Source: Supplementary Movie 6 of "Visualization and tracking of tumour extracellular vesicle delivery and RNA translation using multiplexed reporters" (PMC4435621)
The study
The authors build fluorescent and bioluminescent reporters to label extracellular vesicles (EVs) and their RNA cargo, and use them to follow EVs in cultured cells and in living mouse tumours. The main membrane reporter, PalmGFP, is GFP carrying a palmitoylation signal that targets it to cell membranes.

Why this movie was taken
It is the comparison for films of tumours expressing PalmGFP. Here EL4 mouse thymoma cells express ordinary soluble GFP (green), which is not targeted to membranes. The cells were implanted in a dorsal skinfold chamber on a C57BL/6 mouse and imaged 9 days later in the anaesthetised animal by multiphoton intravital microscopy. The single panel shows the core of the tumour parenchyma; host cells are not labelled. Each frame is a maximum intensity projection of 11 optical sections 4 µm apart (40 µm in total). The printed clock, in min:s, runs from 00:00 to 30:00. Scale bar 50 µm.

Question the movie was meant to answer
When tumour cells carry soluble rather than membrane-targeted GFP, what green objects are visible in the tumour core, and what are their size, number and behaviour over time?

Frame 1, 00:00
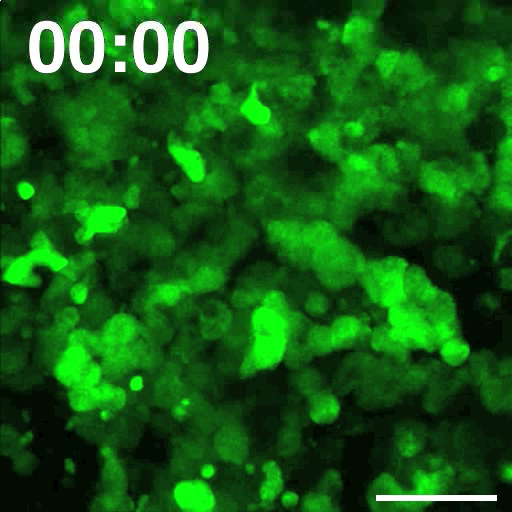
EL4 thymoma cells, a mouse T-lymphoma line, have grown for nine days into a solid tumour in a syngeneic host, so they share this tissue with vessels, stroma and immune cells that carry no label. Soluble GFP diffuses through the cytosol and usually the nucleus, so it fills each cell's volume. It has no anchor in the plasma membrane, and a budding vesicle should capture only the little cytosol it encloses. PalmGFP, by contrast, sits in the membrane that becomes the vesicle's coat. This control therefore asks which small bodies appear in the tumour core without membrane targeting, and whether they move or change in number.

At the start the tumour is densely packed. Most EL4 cells are rounded, about 12–15 µm across, and filled with GFP rather than rimmed by it; one dim ring-like cell is an exception, perhaps with a large vacuole or excluded nucleus. Expression varies widely: a few very bright cells are elongated or tapered, possibly squeezing between neighbours. Unlabelled gaps probably hold host cells, vessels or matrix. Scattered among the cells are compact bodies of about 3–7 µm, far larger than exosomes and more likely cell fragments, apoptotic bodies or small, shrunken cells. A field of fine puncta is not evident, although 40 µm of projected cytosolic signal could hide dim ones.

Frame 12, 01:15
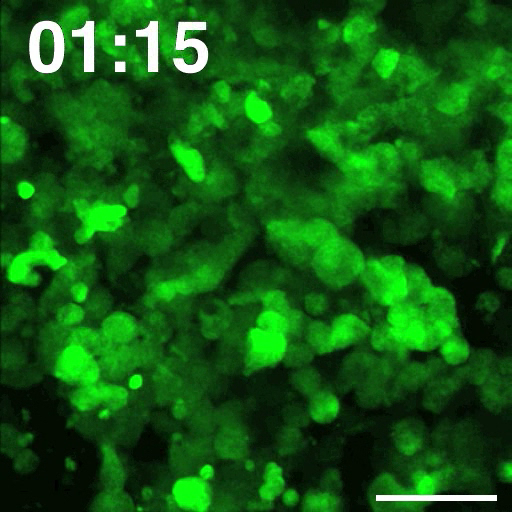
At least one EL4 cell is actively reshaping while the packed tumour around it stays in place. The very bright tapered cell in the upper part of the field starts with a pointed process about 8 µm long, shortens it over roughly the first minute, and ends rounded with its body almost unmoved. Lymphoid cells elsewhere make and withdraw such processes by actomyosin contraction. That is probably happening here, and it looks like probing rather than migration so far. The curved bright cell at the left also narrows slightly.

The compact bodies mostly hold position, shifting only a micron or two, so they are probably wedged between cells or attached to them rather than carried in flow. One small pair fades to a single dim body without a visible transfer or fusion. Several cells, including those in the central clusters, become more sharply outlined; a small depth shift of the tissue could explain this, so I would not call it division or the fading clearance.

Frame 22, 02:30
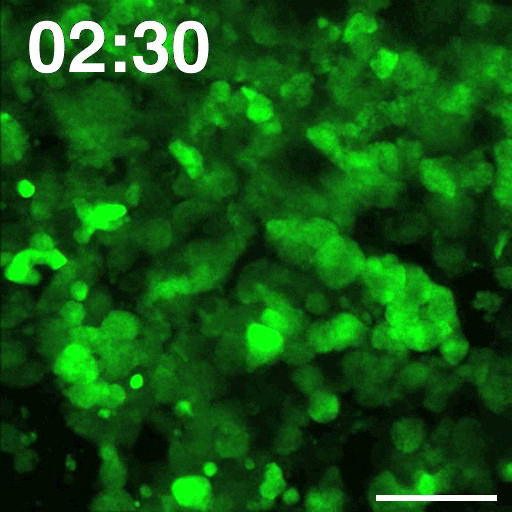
The tapered EL4 cell in the upper part of the tumour changes shape again. Its blunt apex never quite disappears: by 01:45 it is a small knob, and from about 02:00 this lengthens into a pointed process that leans to the upper left and reaches several micrometres by 02:30, while its body barely moves. Having mostly withdrawn a process in the previous interval, it now looks like a cell probing its confined surroundings through alternating protrusion and contraction. Actin polymerisation or a pressure-driven bleb could drive this, but cytosolic GFP cannot tell them apart.

That cell and the elongated one nearby also dim, and the ring-like cell fades from view. A small shift in depth is the likeliest common cause, and could exaggerate the process too, so I would not infer GFP loss or death.

Most compact bodies persist almost in place, still suggesting confinement or attachment. One below the centre brightens, without visible shedding from a neighbour; it may have come into the imaged depth. Neither a clear release event nor a growing population of small bodies is visible.

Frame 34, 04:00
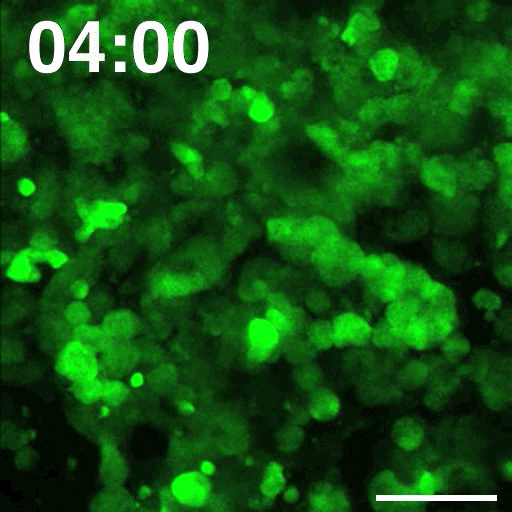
The tapered EL4 cell in the upper part of the tumour keeps reshaping, but this time its body rounds up while the process persists. From about 03:15 the body contracts into a bright sphere about 10 µm across, and by 04:00 the process is a dimmer knob of roughly 5 µm, joined by a narrow neck. Cortical actomyosin tension would probably produce this, pulling the body round while leaving some cytosol in the protrusion. It could be a retracting process, a large bleb or the start of fragmentation. The knob has not detached, so it is not yet a source for the compact bodies, although its size is similar.

Near the upper right, another EL4 cell goes from angular to round. Contraction could explain that, but nearby cells also look sharper, so a small depth shift may contribute.

The brightest compact bodies still hold their places, while a few faint ones dim, with no visible release or uptake.

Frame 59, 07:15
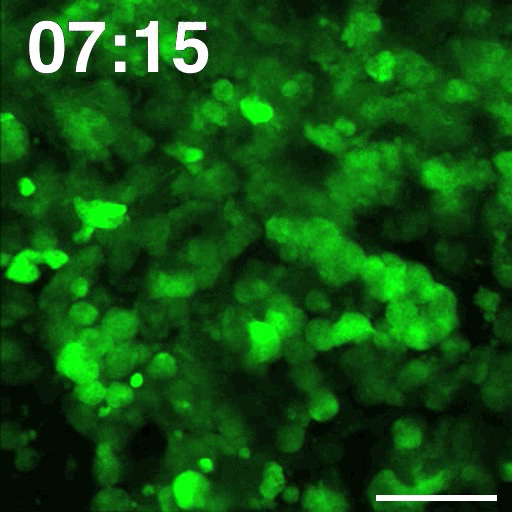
The tapered EL4 cell in the upper part of the tumour takes its knob back instead of shedding it. The knob stays attached and brightens until about 05:00, as if cytosol were moving into it. By 05:45 it is gone, leaving a smooth round body and no detached fragment nearby. That argues against the fragmentation I raised earlier and favours a bleb or process reabsorbed by cortical contraction. From about 06:15 the whole cell stretches toward the same side, to roughly 14 µm long. Repeated extension and recovery fit a living cell probing a confined space, but it has not travelled a cell length.

Its elongated neighbour is remodelling too: its lower extension shortens and the GFP-rich cytosol gathers into a compact body at one end, trailing a thin tail. This could be polarisation, although movement in depth may contribute.

The brightest compact bodies remain nearly fixed, so this cell's protrusive activity has not visibly added to them.

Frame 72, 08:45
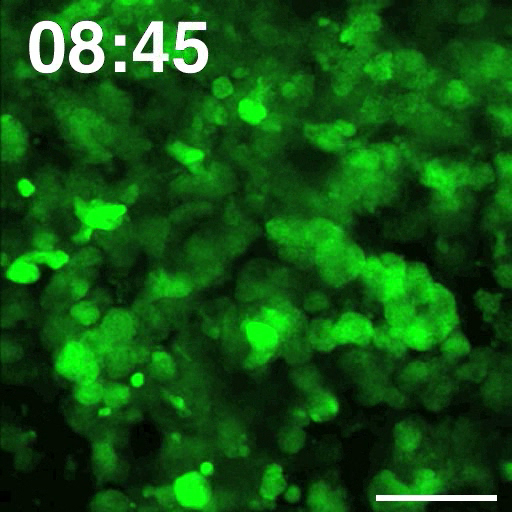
The tapered EL4 cell in the upper part of the tumour redirects its protrusion. Its stretch toward the upper left retracts, and from about 08:00 the body, on its way back to roughly 11 µm and nearly round, pushes out a dim, ragged process from its upper-right side that reaches about 8 µm by 08:45. Cytosolic GFP signal scales with thickness, so the process is probably a thin, actin-driven sheet rather than a swollen bleb like the earlier knob, though a dim neighbour coming into view behind it is possible. Switching sides without moving the body suggests the cell has no stable front.

Its elongated neighbour partly reverses its earlier compaction: its tail brightens and broadens, mainly after 08:15, as if cytosol were flowing back into it, so lasting polarisation now looks less likely.

Most bright compact bodies stay in place. Near the lower edge, a round body about 5 µm across that lay just clear of a very bright cell at 07:15 meets it from about 07:30, at least in projection. One faint body in the lower part becomes a brighter sliver, perhaps a cell process or a change in depth. No release is visible.

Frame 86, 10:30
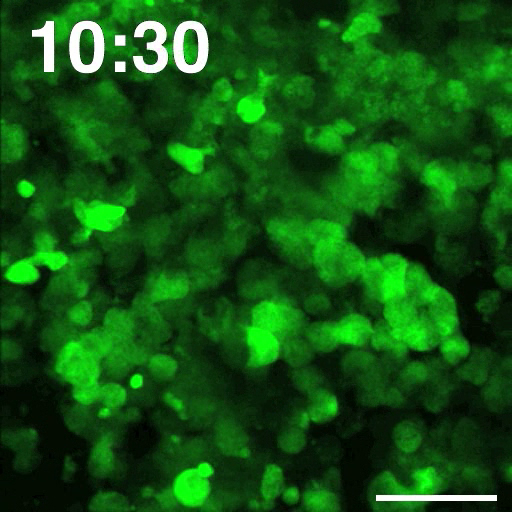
The tapered EL4 cell in the upper part of the tumour now keeps its new protrusion but gathers it into a stalk. Its body rounds to about 11 µm, while the ragged process becomes a dim neck with a brighter, forked tip roughly 11 µm from the body edge. The fork makes a simple bleb unlikely. Cortical contraction has probably squeezed cytosol out of the neck, and the tip could be anchored to matrix or a neighbour. The tip has not clearly detached.

Its elongated neighbour continues to refill: from about 10:00 it broadens into a wedge and extends a thin process on the side facing away from its blunt end. The curved cell at the left gradually thins between its two lobes, which may be constriction or two touching cells separating.

Near the centre, the brightest cell shifts about 4 µm and a dimmer neighbour becomes distinct, though a depth shift may contribute. The brightest compact bodies remain in place, again with no visible release.

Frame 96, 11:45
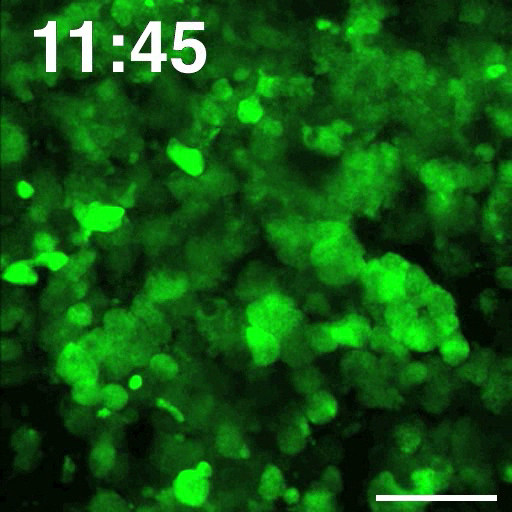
The elongated EL4 cell below the tapered one thins its process until little is left but the tip, and becomes a smooth oblong. The process first swings from pointing sideways to pointing toward the tapered cell, then from about 11:30 separates into a dim base and a brighter tip. By 11:45 the tip is a sliver several micrometres beyond the body, with only very faint signal leading back to the cell. Cortical contraction has probably drawn most of the cytosol home from a process whose tip is held in place. The sliver is the best shedding candidate so far, but a thin tether may remain, and an unrelated object would look similar.

The tapered cell's body stays in place while the tip of its process brightens and broadens to roughly 7 µm. Cytosol may be entering the tip, although a dim adjoining cell blurs its boundary.

In the lower tumour, the faint sliver noted earlier becomes a smooth rod about 13 µm long, more like a thin process or a squeezed cell than a vesicle. A compact body, about 8 µm long, brightens near the upper-right edge without a visible parent, so it may have entered the imaged depth.

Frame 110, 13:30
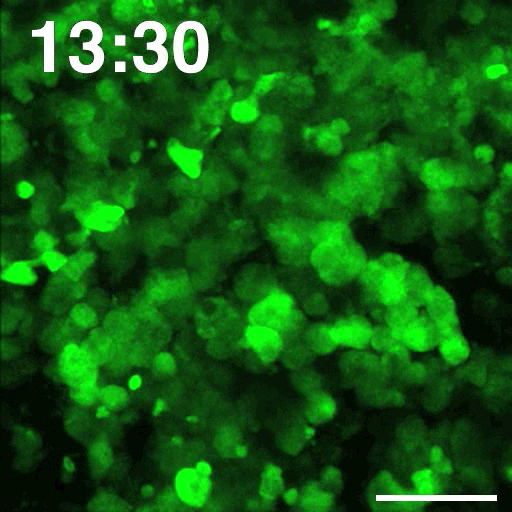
The rod-like process in the lower tumour breaks up, the clearest candidate so far for making a compact body. It holds its length until about 12:45, then thins through the middle. By 13:30 a bright wedge about 5 µm long and a fainter sliver lie at its former ends, with no visible bridge. A process pinching into fragments, or draining its cytosol toward one end, would look like this, but so would its middle dipping out of the imaged depth.

The tapered EL4 cell draws its process tip into a streak about 12 µm long while its body flattens and shifts roughly 2 µm away. A dim neck still joins them, so the tip probably remains attached under tension.

The elongated neighbour still holds its own sliver at first: a faint strand runs from the cell's corner to the sliver at 12:00–12:15, which supports a drained process over an unrelated object. The strand is lost by about 13:00, when the cell indents on one side, and the sliver stays where it was. This is a possible severing, or a tether thinned below detection. At the left, the two lobes of the curved cell are now joined only by a thin strand. Most bright compact bodies remain fixed.

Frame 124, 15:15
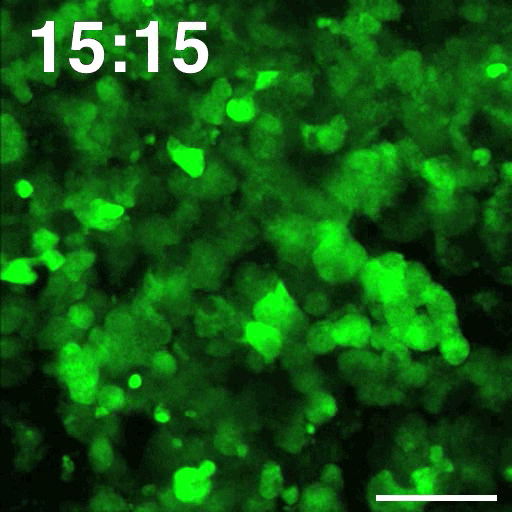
The tapered EL4 cell stretches the link to its process tip close to breaking. The dim neck weakens through the interval but is still faintly visible at 15:15, running from a corner of the rounded body to a bright wedge about 10 µm long. The body has drawn back about 2 µm. Contraction against an anchored tip would thin the neck like this. If it parted, the product would be a cell-sized fragment, far larger than an exosome.

The wedge left by the rod in the lower tumour shifts about 4 µm and becomes a brighter, rounder body about 6 µm across, while the fainter sliver persists without rejoining. Rounding under membrane and cortical tension fits a separated fragment, but also cytosol draining toward one end or a change in depth.

The elongated neighbour fills its indentation and becomes triangular, while the nearby sliver fades in place, so its origin remains unresolved. In the central cluster, a cell raises a point about 4 µm high late in the interval, suggesting that protrusion is not confined to the upper cells. Other bright compact bodies mostly stay fixed.

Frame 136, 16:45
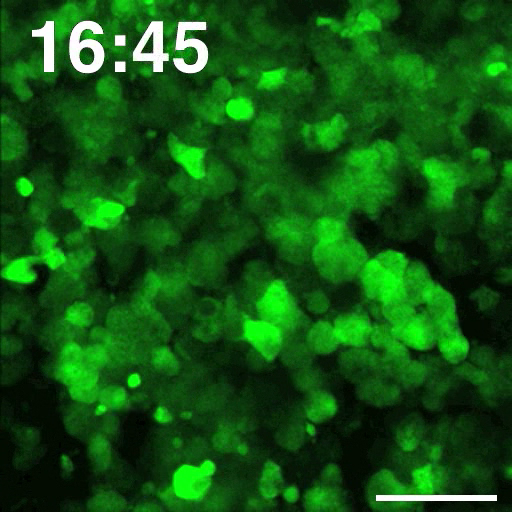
The tapered EL4 cell's link to its wedge now drops below detection, leaving the wedge looking like a separate body. The last faint neck is seen at about 15:45. The rounded cell then stays in place while the wedge widens into a four-cornered shape about 11 µm long and its centre shifts roughly 2 µm farther away, with no visible bridge by 16:15. A severed fragment that keeps its actin cortex could reshape like this, but so could an attached tip whose neck is too thin to see, or a small neighbouring cell that had only overlapped the process, so the release remains unproven.

The elongated neighbour continues to deform in place. From about 16:00 it raises a corner, and by 16:45 the edge between this corner and its older, dimmer process is concave, suggesting two protrusions pulling from one body. The nearby sliver is lost, but other small bodies there fade too, so a depth shift is likelier than uptake.

At the left, one lobe of the curved cell hollows into a hook while the thin strand persists. In the central cluster, the raised point becomes blunter. The lower rod's remnants stay apart, and the brightest compact bodies barely move.

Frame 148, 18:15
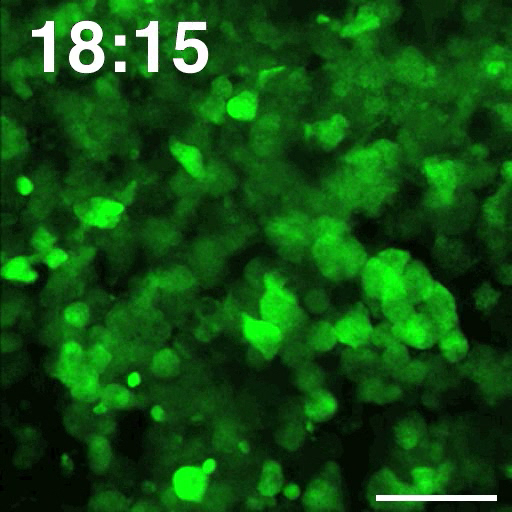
The wedge beside the tapered EL4 cell collapses rather than drifting away, which weakens the case that it was released. It keeps its corners until about 17:15, becomes triangular, then thins from about 17:45 to a streak roughly 11 µm long. As it thins, a dim tail reaches back to the rounded cell, which raises a corner to meet it. A neck too thin to detect probably persisted, letting contraction draw cytosol back, but a separate motile cell, or one leaving the imaged depth, would look similar.

The elongated neighbour withdraws its newer corner by about 17:30 and becomes a smooth taper, again reversing a protrusion without moving away. In the central cluster, the upper cell regains a narrow point late in the interval.

Near the lower edge, the very bright cell, about 14 µm across, still presses against the round 5 µm body that lay clear of it until about 07:15. The notch between them deepens slightly. Because this body was separate before contact, it is an adjoining body rather than a bleb pinching off. Isolated bright bodies at the left stay fixed.

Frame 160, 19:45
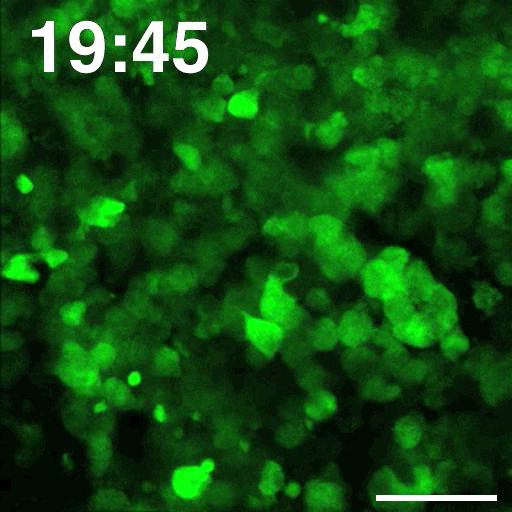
An EL4 cell in the central cluster gains a ring of GFP at its raised point, faint by about 19:15 and clear by 19:30, roughly 9 by 7 µm with a dark interior. Soluble GFP would fill an ordinary bleb, so this is more likely a thin sheet of cytoplasm around an unlabelled volume, such as a large vacuole or a process curling around a host cell. A separate thin-rimmed cell coming into the imaged depth would look similar. The brighter cell below draws one corner into a narrow spike.

The streak beside the tapered cell fades almost completely, while that cell becomes a smooth oval. Retraction, drainage or loss of focus could explain this; no lasting fragment is seen. The elongated neighbour dims and shortens from about 20 to 16 µm, with a depth shift again possible.

Near the lower edge, the round body stays against the bright cell and the notch between them partly fills, consistent with two soft bodies pressed together. The larger remnant of the lower rod lengthens to about 7 µm, and most other compact bodies stay fixed.

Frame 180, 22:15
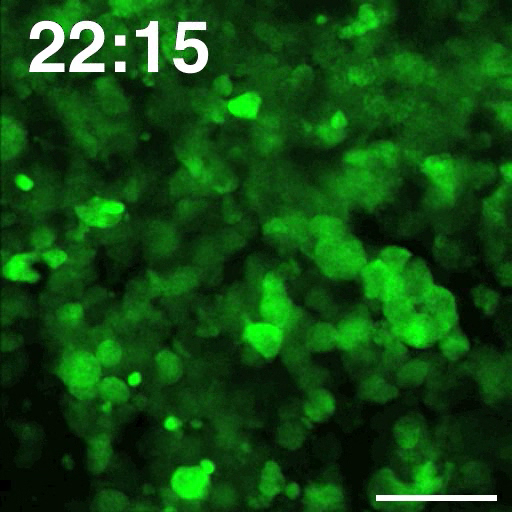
The larger remnant of the lower rod now travels, the clearest exception so far to the near-fixed positions of the compact bodies. It stays put until roughly 20:45, then rounds to about 6 µm and ends some 6 µm from its start, while the rod's smaller remnant stays beside it. Displacement followed by rounding suggests a small motile cell or a fragment with a working cortex, though pushing by neighbours or tissue movement could also shift it. Several stationary bodies nearby argue against simple field drift.

In the central cluster, the ring persists to about 21:00, then collapses into a dim curved band that is still joined to its cell at 22:15, while the brighter cell withdraws its spike to a blunt corner. A deforming process now seems likelier than a stable separate cell, although loss of focus probably adds to the dimming.

The tapered cell becomes angular again without moving. Its elongated neighbour blurs and dims after 21:00 as cells at the lower left sharpen, so a local depth shift probably contributes. A bright crescent appears meanwhile on the far rim of the rounded cell beside it. The body near the lower edge still touches the bright cell.

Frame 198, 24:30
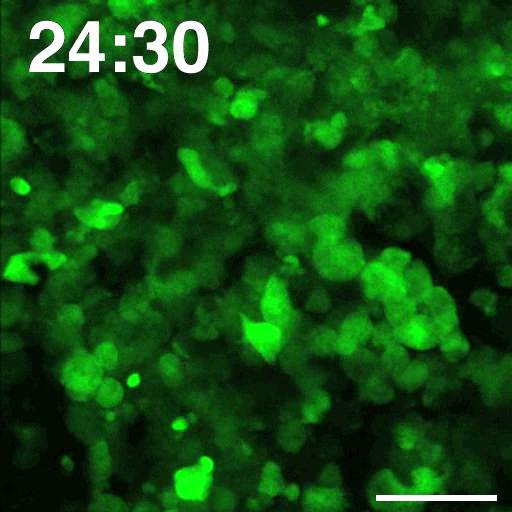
The tapered EL4 cell starts another cycle of protrusion and withdrawal without moving its body. From about 23:00 it extends a dim process from its upper-right side, hooked at the tip by 23:45, and by 24:30 this has shortened with no detached piece visible. The body dims meanwhile, from cytosol redistribution or a depth shift.

Its elongated neighbour returns as a sharp, curved rod that reaches the crescent on the rounded cell's rim, so that rod and crescent now read as one body with a thin tail, about 30 µm in all. Its earlier fading therefore was not lasting GFP loss. The tail suggests a living cell squeezed along its neighbour, but the crescent was visible before the two met and may belong to the rounded cell.

The bright cell in the central cluster regrows a spike of about 7 µm at its upper-left corner, and above the upper cell the remnant of the ring brightens into a hook. At the left, the strand joining the curved cell's lobes thickens into an arch, favouring one cell over two separating ones.

The travelling body in the lower tumour moves about 3 µm more, and its centre closes from about 10 to 6 µm from the rod's smaller remnant. Elongation before rounding fits self-propelled movement better than passive wedging.

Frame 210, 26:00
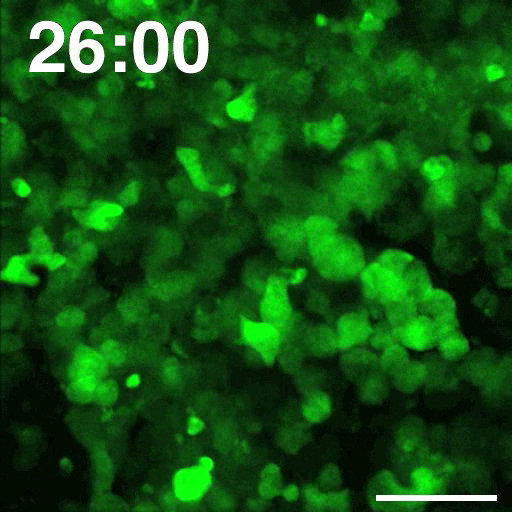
The travelling compact body in the lower tumour speeds up and runs into the rod's smaller remnant. Its centre covers about 6 µm by 25:45, meeting the remnant at about 24:45 and becoming wedge-shaped, while the remnant is left as a small knob at its upper side. Two pieces of one former rod are therefore touching again, which fits one cell whose thinned middle was never severed as well as it fits two fragments. A bright body nearby stays fixed, which argues against field drift. About 4 µm per minute is slower than the average of over 10 µm per minute reported for T cells in lymph nodes (PMC4865483), so crawling by a small or squeezed cell is plausible, although the contact blurs its outline.

The tapered EL4 cell swaps its shortened process for a narrow spike from about 25:15, reaching roughly 7 µm, while its body stays nearly in place. Its elongated neighbour keeps its rod and tail.

In the central cluster, the hook left from the ring changes shape: its outer limb fades by 25:15 as the limb beside the upper cell's tip thickens into a bright, compact body. A dim band joins it to the cell, so cytosol has probably been redistributed within one process rather than carried by a free body. The brighter cell below shortens its spike.

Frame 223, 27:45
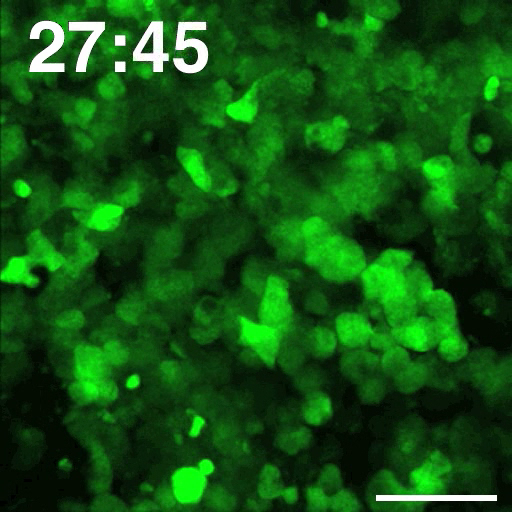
A second compact body starts to move, so travel is no longer limited to the one in the lower tumour. The body near the upper-right edge shifts about 6 µm, mostly after 27:00, and stretches into a two-lobed shape about 10 µm long, while a small round cell below it stays put. A small motile cell or an active fragment could do this, although cells pushing from beside it might too. The earlier traveller pauses, moving only about a micron as it narrows into a rod with the smaller remnant still beside one end.

In the central cluster, the remnant of the hook thins into a band joined to the upper cell and has almost gone by 27:45, which favours a retracting process over a free body. The elongated cell loses most of its tail's signal after 27:15 and thickens into a smooth oblong; contraction could do this, but the tail may have been the neighbour's bright rim. The tapered cell draws its spike longer and thinner, towards a faint strand that may belong to a neighbour. The round body near the lower edge still touches the bright cell.

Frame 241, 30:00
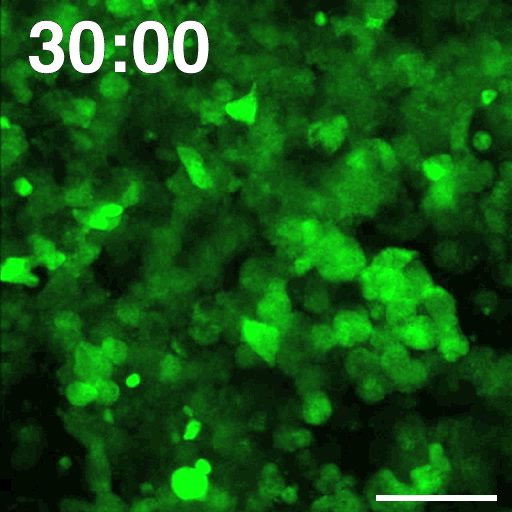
The travelling body in the lower tumour slows again, moving only about 2 µm as it changes from a narrow rod to a plump wedge. The rod's smaller remnant, about 3 µm across, stays where the traveller met it and is seen more clearly beside it by 30:00. It need not be newly shed, because it can be followed back through that contact, and a thin tether between the two cannot be excluded. The upper-right traveller moves another 3–4 µm, mostly by 28:45, and rounds from a two-lobed form to about 6 µm; stretching, moving and rounding again fit a motile cell or active fragment.

The tapered EL4 cell keeps a short spike, while the faint strand beyond it disappears. In the central cluster, the brighter cell pulls its spike into a blunt corner and the upper cell shortens. The elongated cell dims as cells at the lower left sharpen, so depth probably contributes. The round body near the lower edge still lies against the bright cell, with no sign of engulfment.

After 30 minutes, the GFP-filled bodies here remain micrometre-scale, few and mostly fixed, with no visible field of fine puncta and no proven release.

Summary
Soluble GFP fills the EL4 cells, so the movie reports cell shape and any pieces large enough to hold visible cytosol. The tumour kept its packed architecture for 30 minutes while individual cells remodelled. The tapered cell mostly withdrew a process by 01:15, formed and reabsorbed a knob by 05:45 and changed protrusive side by 08:45. Its process tip lost visible contact with the body at about 16:00, a dim tail reached back by about 17:45, and no lasting fragment remained at 19:45. It ended with another spike, its body only about 5 µm from its start. This probably reflects actomyosin contraction and actin-driven extension. In the central cluster a cell raised a point that became a ring (about 19:15–21:00), then a dim curved band and a hook, and had almost retracted by 27:45.

Most compact bodies stayed fixed, probably wedged or attached. Two moved late, one in the lower tumour after 20:45 and one at upper right after 27:00. A round 5 µm body near the lower edge was separate from the bright cell beside it at 04:30–06:45 and touched it from about 07:30; it is an adjoining body, not a bleb. The tissue drifted by up to about 2 µm out and partly back, twice, and overall brightness fell and rose with it, so shifts in depth probably caused much of the dimming and reappearance.

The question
With soluble GFP, the objects in the tumour core are mainly whole cells about 12–15 µm across, plus processes and compact bodies of roughly 3–8 µm, compatible with fragments, apoptotic bodies or small cells. A rough tally of bright, compact bodies in that size range gives between 8 and 21 at different times, with no upward trend; depth shifts and small cells affect it. Most hold position, as the one below the left-hand cluster does throughout, shifting less than 3 µm; the lower traveller moves about 8 µm from 22:15 to 30:00. No field of fine puncta appears and no release is proven. The PalmGFP tumour core in Supplementary Movie 2 looks different at the same scale: cells are rimmed, some hold clusters of vesicles, and small puncta are scattered around them. About 680–820 spots near 1.5 µm are detected per frame there against about 60–150 here, although membrane edges inflate the PalmGFP count and image grain and cell texture add to this one. The control therefore fits the view that the puncta depend on membrane targeting of the reporter. It does not show that EVs are absent here: dim or sub-resolution EVs carrying little cytosol cannot be excluded.

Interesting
1. The tapered cell cycles protrusions on different sides without sustained travel. It may be confined, adherent or lacking a stable front. I am confident of the reshaping, unsure of the cause. Imaging an F-actin reporter with labelled matrix and host cells, then inhibiting myosin or ROCK, would test this.

2. The lower traveller can be followed back to the larger piece left when the rod broke up at about 13:15. The smaller piece persisted beside it, met it at about 24:45 and lay next to it at 30:00. These may be two fragments, one of them motile, or one small cell whose thin middle stayed intact but invisible. The traveller's continuity is clear and the smaller piece's is likely; their nature is uncertain. A nuclear marker plus a membrane label, in faster volumes kept as separate sections, would distinguish these and show any bridge.

3. The bright lower cell touches a compact body intermittently at first, is clear of it at 04:30–06:45, and remains against it from 07:30 to 30:00 without visible engulfment. This could be adhesion, crowding or an early stage of uptake. The persistent contact in projection is clear, but true contact in depth is not. Unprojected stacks, differently labelled EL4 populations and an apoptosis marker would test it.

